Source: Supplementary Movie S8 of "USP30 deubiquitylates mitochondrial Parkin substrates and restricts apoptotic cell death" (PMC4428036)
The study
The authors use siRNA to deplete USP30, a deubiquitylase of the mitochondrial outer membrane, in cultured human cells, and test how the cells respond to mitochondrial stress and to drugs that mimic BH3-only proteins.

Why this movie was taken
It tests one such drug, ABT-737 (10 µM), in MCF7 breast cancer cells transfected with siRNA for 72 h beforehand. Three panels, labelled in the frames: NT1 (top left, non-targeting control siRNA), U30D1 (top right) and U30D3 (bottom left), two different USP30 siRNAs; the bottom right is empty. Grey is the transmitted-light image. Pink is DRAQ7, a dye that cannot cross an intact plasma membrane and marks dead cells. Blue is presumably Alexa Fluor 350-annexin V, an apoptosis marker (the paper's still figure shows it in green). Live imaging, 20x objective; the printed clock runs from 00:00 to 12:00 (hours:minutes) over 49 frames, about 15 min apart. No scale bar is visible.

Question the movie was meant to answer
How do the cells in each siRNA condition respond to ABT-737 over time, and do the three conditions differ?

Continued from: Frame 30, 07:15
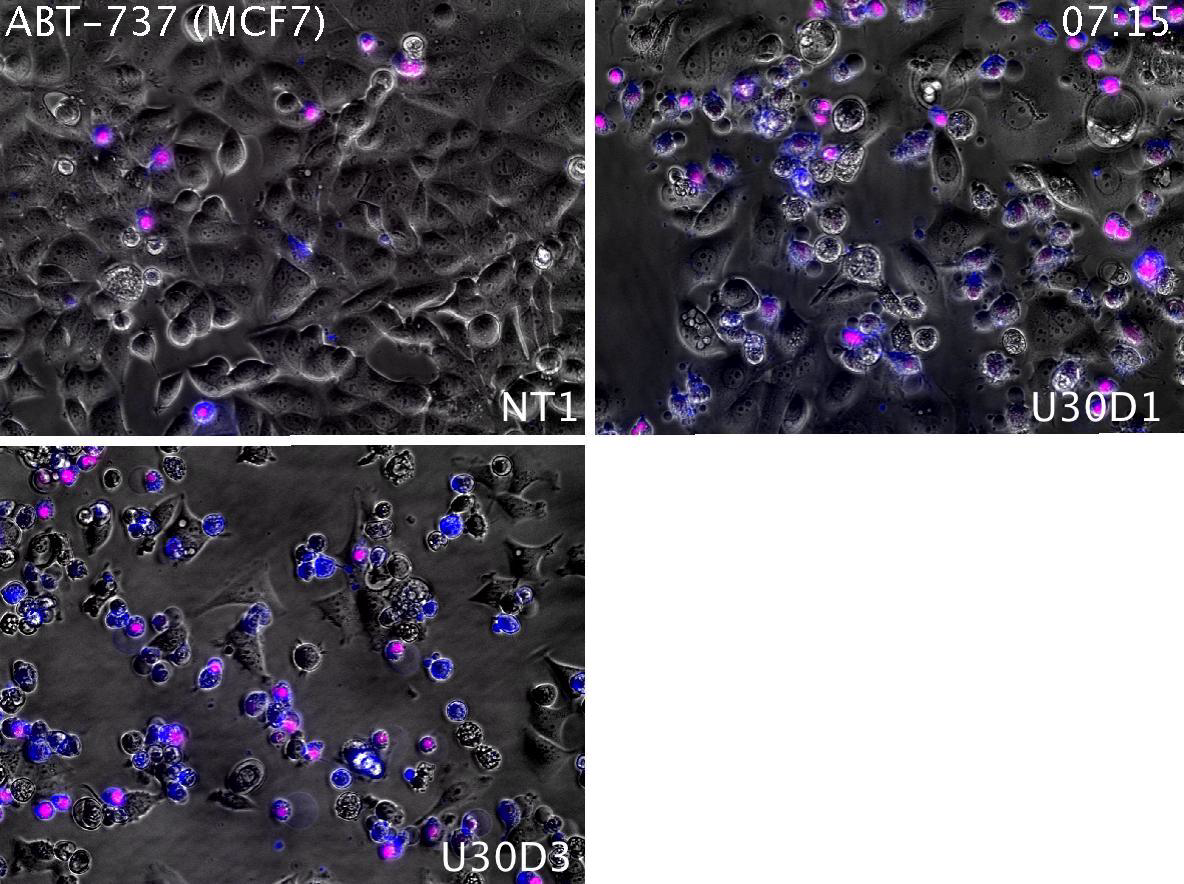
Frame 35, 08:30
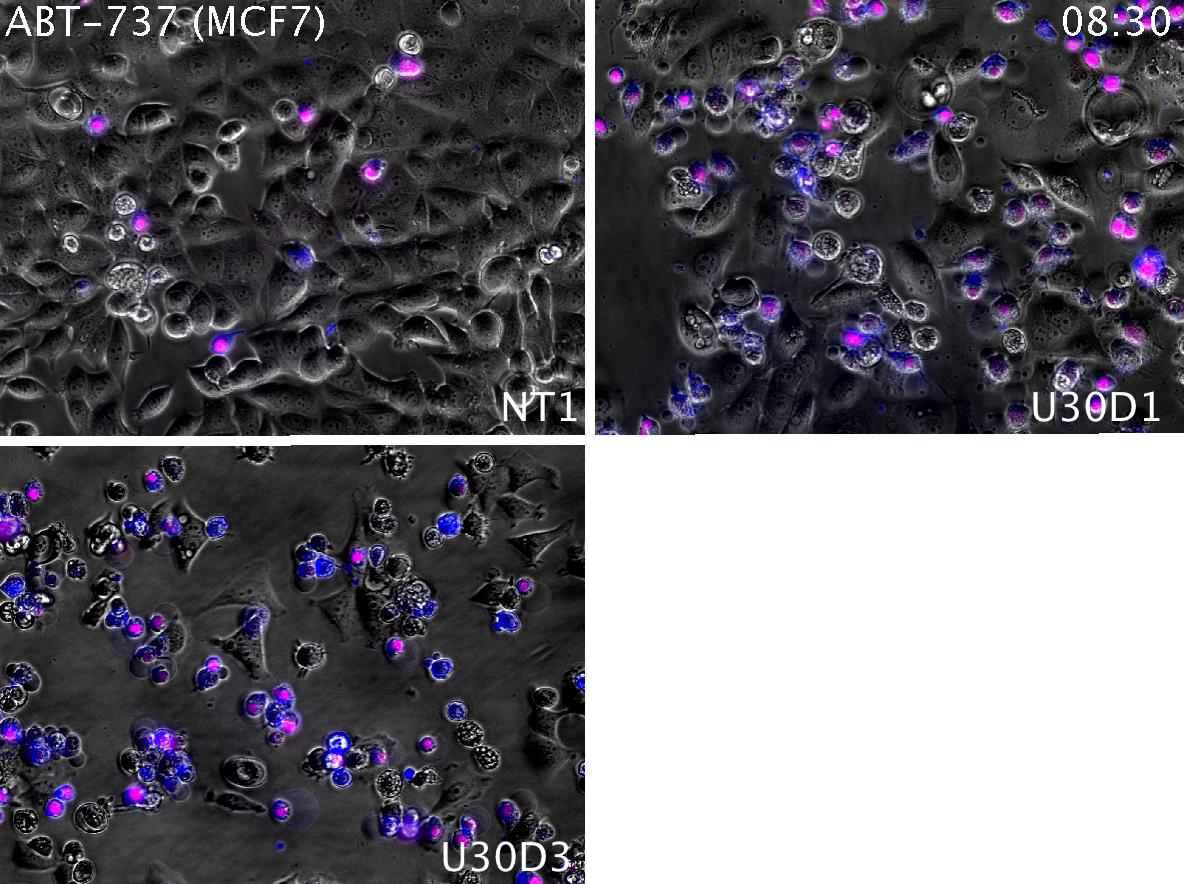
NT1 cells still complete mitosis under ABT-737 while USP30-depleted cells progress through late death. In the upper NT1 layer, a tapered cell rounds into a smooth sphere by 07:30 and becomes a doublet by 08:30. That hour-long, dye-free rounding fits division rather than apoptosis. The vacuolated NT1 cell that died in place stays bright with DRAQ7, but the second spot beside it is gone by 07:30 and was therefore loose. The first NT1 cell to die also floats off by 07:45, so counts can lose local deaths as well as gain debris. One DRAQ7-positive corpse slides down the layer, and another appears for a few frames before moving on.

In U30D3, clustered apoptotic bodies gain DRAQ7 and pale halos, extending secondary necrosis, while a few spread survivors hold their shape. A large loose clump floats away, so labelled bodies can vanish without any recovery.

In U30D1, a contracted, annexin V-labelled cell that carried a pale balloon at 07:15, with at most a trace of DRAQ7, stains clearly by about 08:15. Swelling can thus precede obvious dye entry, probably as ion and water control fails. DRAQ7 also rises in other collapsed cells, from 23 clearly stained bodies at 07:15 to 32. A large cell in which bright bodies shift inside a clear space has looked much the same for hours and lacks DRAQ7, so it is probably vacuolated or cell-in-cell rather than freshly blistering. Spread islands remain, consistent with survivors having a higher threshold.

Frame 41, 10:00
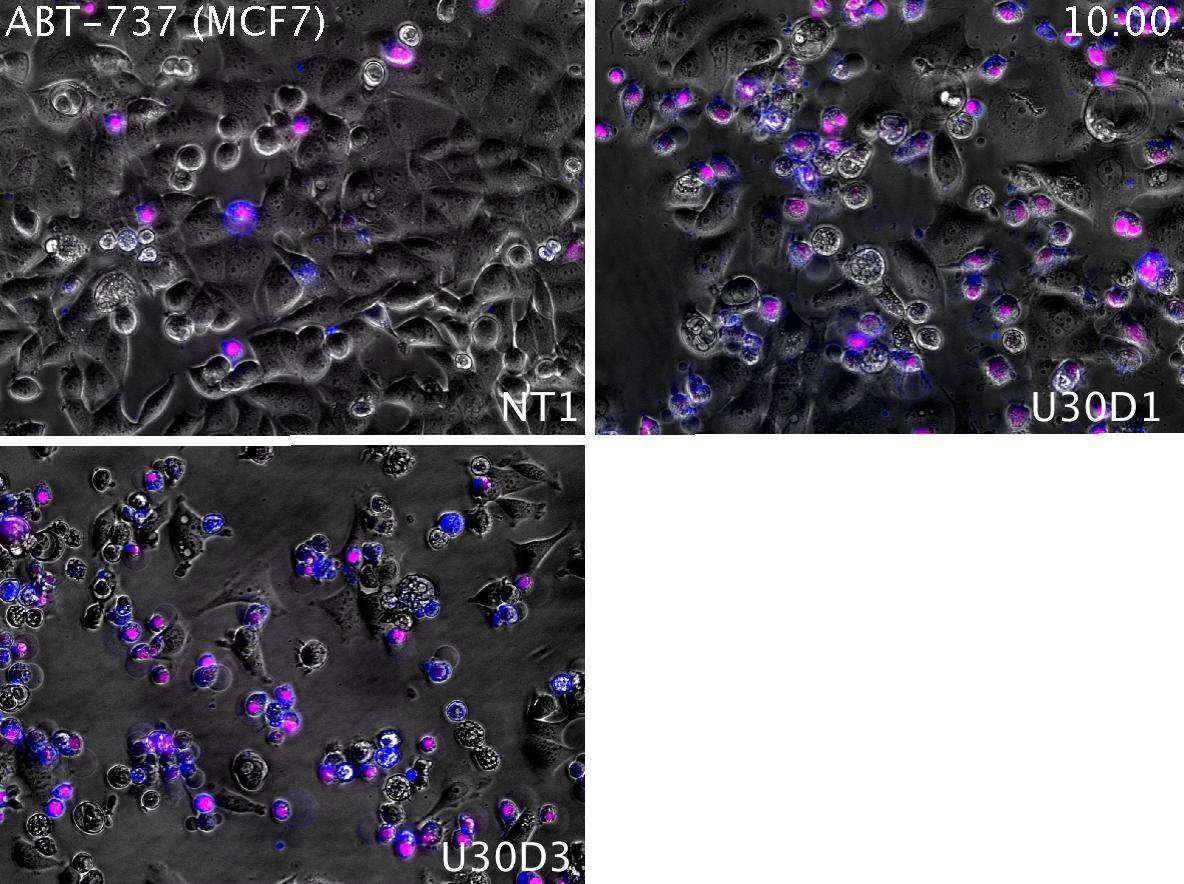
NT1 cells continue to divide, but a few more now appear to yield to ABT-737. At the edge of the central NT1 gap, a cell rounds up, elongates with a band across its middle that probably marks aligned or separating chromosomes, and becomes an unlabelled doublet by 09:45. A second doublet forms higher in the layer. By contrast, one cell low in the layer shrivels into a small, bright body at about 09:45, and a body beside the bubbly cell becomes granular. Both lack DRAQ7, so they may be late apoptotic responders. The large, annexin V- and DRAQ7-positive body in the layer appears only at 10:00 and probably floated in.

The USP30-depleted cells mainly continue their secondary necrosis. Clearly DRAQ7-positive bodies rise from 32 to 45 in U30D1 and from 29 to 42 in U30D3 since 08:30, mostly by strengthening within already collapsed cells, and thin blisters expand around contracted bodies. In U30D3, pale balloons enlarge around more apoptotic bodies as a clump loosens. Spread survivors remain in both, so little new commitment accompanies this rising DRAQ7: it largely reports earlier deaths.

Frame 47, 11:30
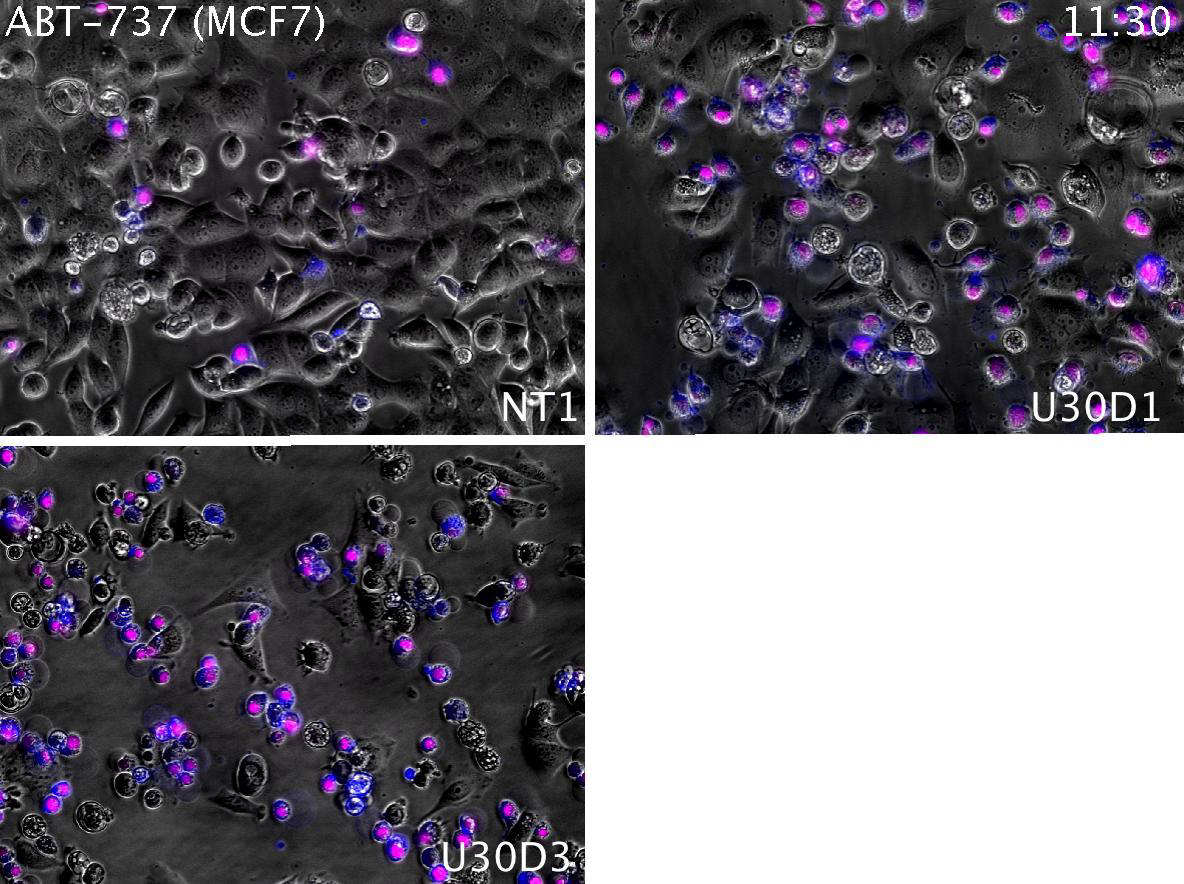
ABT-737 now pushes more NT1 cells into apoptosis, though most of the layer survives. In the upper layer, a group of spread and rounded cells beside a stained corpse pulls together by about 10:30 into a lobed, blebbing mass, leaving gaps. It does not visibly take up DRAQ7 itself, as expected early in apoptosis. Lower down, another cell shrinks into a small, bright body that then shows annexin V at its edge. MCL-1 or residual guardian activity has probably delayed these cells rather than protected them fully. The large labelled body seen at 10:00 is gone by 10:15, confirming that it was floating.

Late commitment also continues after USP30 depletion. A spread U30D3 survivor collapses into a spiky, unlabelled body by about 10:45, and granular, elongated U30D1 cells round up near 11:15 to 11:30. Older U30D3 bodies keep their pale balloons, and those in one cluster show more DRAQ7, consistent with secondary necrosis. NT1 death remains far rarer, so the difference persists, albeit with unequal starting points.

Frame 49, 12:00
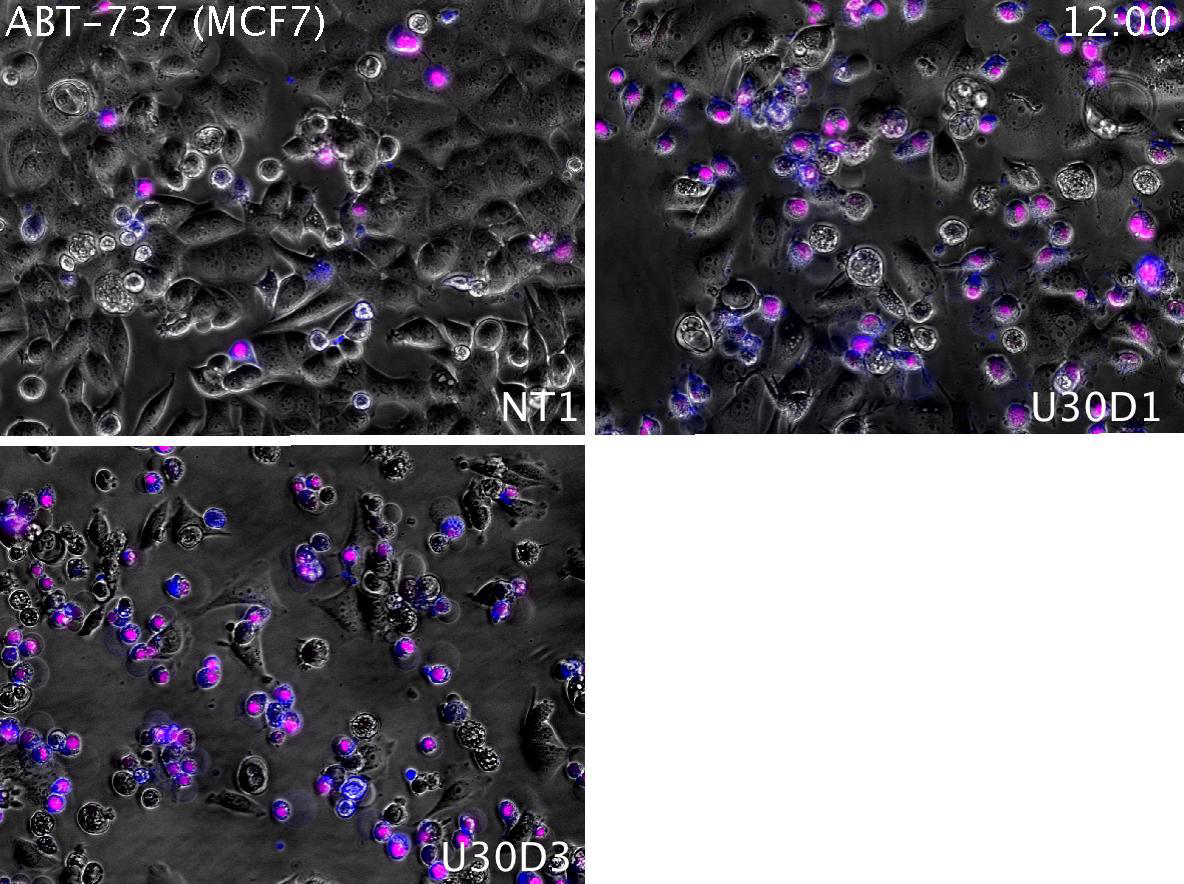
By twelve hours, USP30 depletion has mainly brought death forward and made it far more widespread, while NT1 deaths remain few and have become more frequent only late. In U30D1, the granular cell with a trailing tail rounds up completely and largely excludes both dyes, so this is a fresh commitment beside older, stained bodies. A large cell nearby, in which bright bodies had long lain within a clear space, now shrinks tightly around them without DRAQ7. That looks like a vacuolated or cell-in-cell host collapsing, not a cell newly fragmenting into blebs, because the inner spheres were already present.

In NT1, the contracted group pulls further apart, opening a gap at its centre, and a rounded neighbour of the small bright body gains faint annexin V at its rim. One large, unlabelled rounded cell travels across the layer, so it has lost adhesion and is not dividing in place. An annexin V- and DRAQ7-positive clump appears only at 11:45 and has drifted through.

U30D3 changes little beyond moving debris. Two siRNAs giving similar outcomes support sensitisation to ABT-737, probably through easier BAX/BAK activation, but without drug-free knockdowns or a rescue, this movie cannot establish that mechanism.

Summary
MCF7 survival depends on BCL-2-family guardians restraining BAX and BAK at the mitochondrial outer membrane. ABT-737 blocks BCL-2, BCL-XL and BCL-W but largely spares MCL-1. Most cells began attached and DRAQ7-free, although the U30D3 culture was already sparser and more annexin V-positive.

Many USP30-depleted cells contracted and blebbed in one wave, mostly between 00:45 and 01:30, each within about 15 to 30 minutes but at different times. This fits a switch-like mitochondrial commitment, which the movie does not label. Annexin V had spread over most collapsed U30D3 bodies by about 03:00 but reached many U30D1 bodies later and more weakly. DRAQ7 entry was slower still: clearly stained bodies rose from 19 to 50 in U30D1 and from 17 to 57 in U30D3 between 06:00 and 12:00, largely in cells that had contracted earlier. Pale balloons swelled around some, indicating secondary necrosis. Spread survivors persisted, with occasional late collapses.

NT1 cells stayed a largely continuous layer, and several divided under the drug. Isolated NT1 cells died early: one contracted at 00:45 and took up DRAQ7 at about 04:30, and another contracted by 06:00 and stained by 07:00. More contracted or gained annexin V from about 09:45, but NT1 ended with only about nine stained bodies, some of them debris. Drifting corpses repeatedly altered label counts.

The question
The conditions differ: many U30D1 and U30D3 cells die early, whereas most NT1 cells survive twelve hours with rare early deaths and limited late ones. The 00:00 and 01:45 frames best show the early divergence. The 06:00, 08:30 and 12:00 frames show membrane failure following in the knockdowns while the NT1 layer persists.

The movie answers clearly that responses differ, but only partly that USP30 loss sensitises cells to ABT-737. Agreement between two siRNAs supports this, as does the companion U2-OS movie with the same siRNAs and drug, where both knockdowns contract sooner than NT1. Unequal starting densities and health, one field per condition, floating corpses, and no drug-free knockdowns or rescue limit the claim. BAX/BAK opening and caspase activity are inferred.

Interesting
1. Contraction preceded annexin V by as little as about 15 minutes in one NT1 cell, by about half an hour to an hour across U30D3, and by two hours or more in some U30D1 cells. DRAQ7 usually followed by hours. Scramblase activation may be slow without caspase-3, but a lag that varies between cells sharing that defect needs another factor too. I am confident of the lag but not its cause. Restoring caspase-3 while imaging a caspase reporter would test it.

2. Pale balloons enlarged around apoptotic bodies, sometimes before clear DRAQ7: one U30D1 cell carried a balloon at 07:15 and stained strongly only by about 08:15. Osmotic swelling could precede membrane rupture, perhaps involving NINJ1; caspase-3-cleaved gasdermin E seems less likely here. The swelling is clear, the mechanism speculative. Osmotic protectants, NINJ1 knockout and graded-size dyes could separate these.

3. Several large cells have ring-like outlines around inner bodies. In one U30D1 cell, bright bodies shift inside a clear space from about 02:00 until the outer cell shrinks around them after 11:00. In NT1, a spread cell with refractile bodies in a vacuole contracts and dies while a round, dye-free body separates from it. These may be cell-in-cell structures, since entosis occurs in MCF7 (PMC9402552), or simply vacuoles. My confidence is low. Two-colour membrane labelling, LAMP1 staining and ROCK inhibition before plating would distinguish them and show whether an inner cell can outlive its host under the drug.

